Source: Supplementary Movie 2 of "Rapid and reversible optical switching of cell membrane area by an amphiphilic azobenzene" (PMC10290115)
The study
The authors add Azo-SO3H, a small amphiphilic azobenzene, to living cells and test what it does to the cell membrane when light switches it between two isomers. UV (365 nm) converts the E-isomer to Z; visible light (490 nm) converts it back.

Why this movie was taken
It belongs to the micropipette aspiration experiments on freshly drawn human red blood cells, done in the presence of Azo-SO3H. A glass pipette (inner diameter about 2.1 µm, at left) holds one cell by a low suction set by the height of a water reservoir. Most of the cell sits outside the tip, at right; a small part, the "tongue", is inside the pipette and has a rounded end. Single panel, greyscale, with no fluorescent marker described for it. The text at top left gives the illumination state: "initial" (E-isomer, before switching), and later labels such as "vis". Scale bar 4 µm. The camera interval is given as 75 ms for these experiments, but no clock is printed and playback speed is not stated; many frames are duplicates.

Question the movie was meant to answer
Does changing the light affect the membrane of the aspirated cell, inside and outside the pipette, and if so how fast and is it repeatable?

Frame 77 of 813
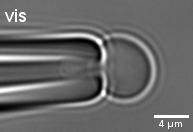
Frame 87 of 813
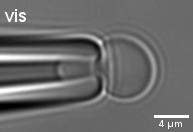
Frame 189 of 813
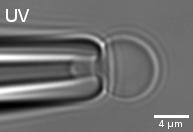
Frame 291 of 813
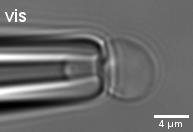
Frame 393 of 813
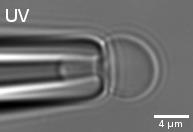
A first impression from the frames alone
New membrane goes slack outside before the tongue regrows, and UV retreat never shows this. Frames: in all ten visible recoveries (clearest at 70, 140 and 511) the dome goes limp and folds while the tongue stays near its UV length. The dome then tightens, a pucker appears at the mouth (291), and the tongue jumps. UV retreats pass under a smooth dome (325, 475). Established: at constant volume and suction, slack outside should be drawn in quickly, and a stretched membrane cannot be limp. Inference: relaxed area rises faster than it can cross the mouth, so the tongue is held back by wall friction, spectrin shear or buckled membrane blocking the neck. Alternatively, one-sided insertion into the outer leaflet bends the membrane outward and resists entry. Tongue length alone would therefore underestimate how fast area changes in the recovery direction.

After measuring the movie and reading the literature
Red cell goes limp before being sucked in
In one red cell held on a pipette, each of ten switches to visible light made the outer part go briefly limp while most of the tongue's growth was still to come, and none of ten UV switches did; the paper already describes this order.

Two tests went against the stronger reading. The tongue is not held at its UV length, and how long the dome stays limp does not predict how slowly the tongue rises (Spearman -0.03, ten cycles). Tests of the cause, namely pressure records, other suctions and spectrin-free vesicles, cannot be run on this material.

A red cell held by weak suction should show gained membrane as a longer tongue. In this one cell the outer dome went limp in ten of ten visible-light recoveries and in none of ten UV retreats. Limp images match no frame outside the visible windows (peak dissimilarity 0.39-0.67, against at most 0.061 elsewhere). The 19 UV frames with the tongue in mid-travel stay at or below 0.052, so tongue movement alone does not cause it. Frames flagged by a cruder contour measure and then viewed were focus changes.

The order needs correcting. At the first limp frame the tongue had covered 8-24% of its path in all ten cycles, and the onsets share a frame in nine. Pipette shift of up to half a pixel makes the smallest advances uncertain. Most travel still lies ahead: the tongue is at 16-32% when the dome looks least round, then jumps by 29-43% of its path in one step. A further 11-48% follows the limp phase. Limpness is short, one kept frame in four cycles, and shortens over the movie. Only alternate frames were available.

The likeliest cause is ordinary mechanics: area appears quickly, tension falls, and suction takes up the excess at a rate set by membrane viscosity and shear stiffness. This is inference. One captured cell passes from limp with a short tongue to smooth with a long one in 0.4 s, without a light change. Curvature from one-sided insertion may contribute; neck blockage, friction and a suction change are less likely but not all excluded.

The source paper already says in words, for this movie, that fluctuations come first and extension second, and that UV shows none. Its plots show the tongue only. It prefers dye intercalation as the reason for slower recovery; vesicle work attributes similar times to hydrodynamics and membrane viscosity.

What is left as new is small: frame-level numbers in one cell, and the caution that the tongue alone misses the first moments of slackening. Plotting dome shape with tongue length at several suctions would show whether this matters for published times.

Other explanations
1. Outer-leaflet curvature resists entry. For: mottled dome, echinocytes in Movies 1 and 4. Against: entry starts with limpness in 10/10 and suction wins within about 1 s. Likely a contributor; 20% as main cause. Not separable here.
2. Buckled membrane blocks the neck. For: pucker in 6 recoveries. Against: seen while the tongue advances. 8%.
3. Wall friction. Against: entry begins with limpness, UV retreat is fast. 5%.
4. Suction drop. Against: phase locked to visible light in 10/10 cycles, tongue advancing meanwhile. No pressure record, so not excluded. 5%.
5. Focus or splice artefact. Focus jitters throughout, but limp images match no frame outside visible windows. 2%.

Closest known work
Nearest: PMC10290115 (opened, source) reports the same order and the same absence under UV. New beyond it: only the frame-level numbers and the correction that entry starts with limpness.
PMC10625111 (passages opened): azo-PC vesicles, 335 and 525 ms, rates attributed to vesicle hydrodynamics and membrane viscosity; no pipette tongue, no spectrin, opposite faster direction.
PMC6096984 (passages opened): F-azo vesicles change area and bud over ten cycles, slower recovery; no pipette.
Searches returned nothing closer in titles and abstracts.

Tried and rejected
- Contour deviation alone false-flagged UV frames 331, 409, 623-639, 697; those viewed (331, 409, 623, 697) are smooth domes at another focus. Replaced by image matching.
- Tip-corner registration was unstable; replaced by a joint patch.
- Test that longer limpness means slower tongue rise: came out null, so the mechanical share of t_vis was downgraded.
- Not possible: excess dome area (one focal plane, folded shape), pressure, different suctions, coated pipettes, spectrin-free vesicles, undecoded alternate frames.

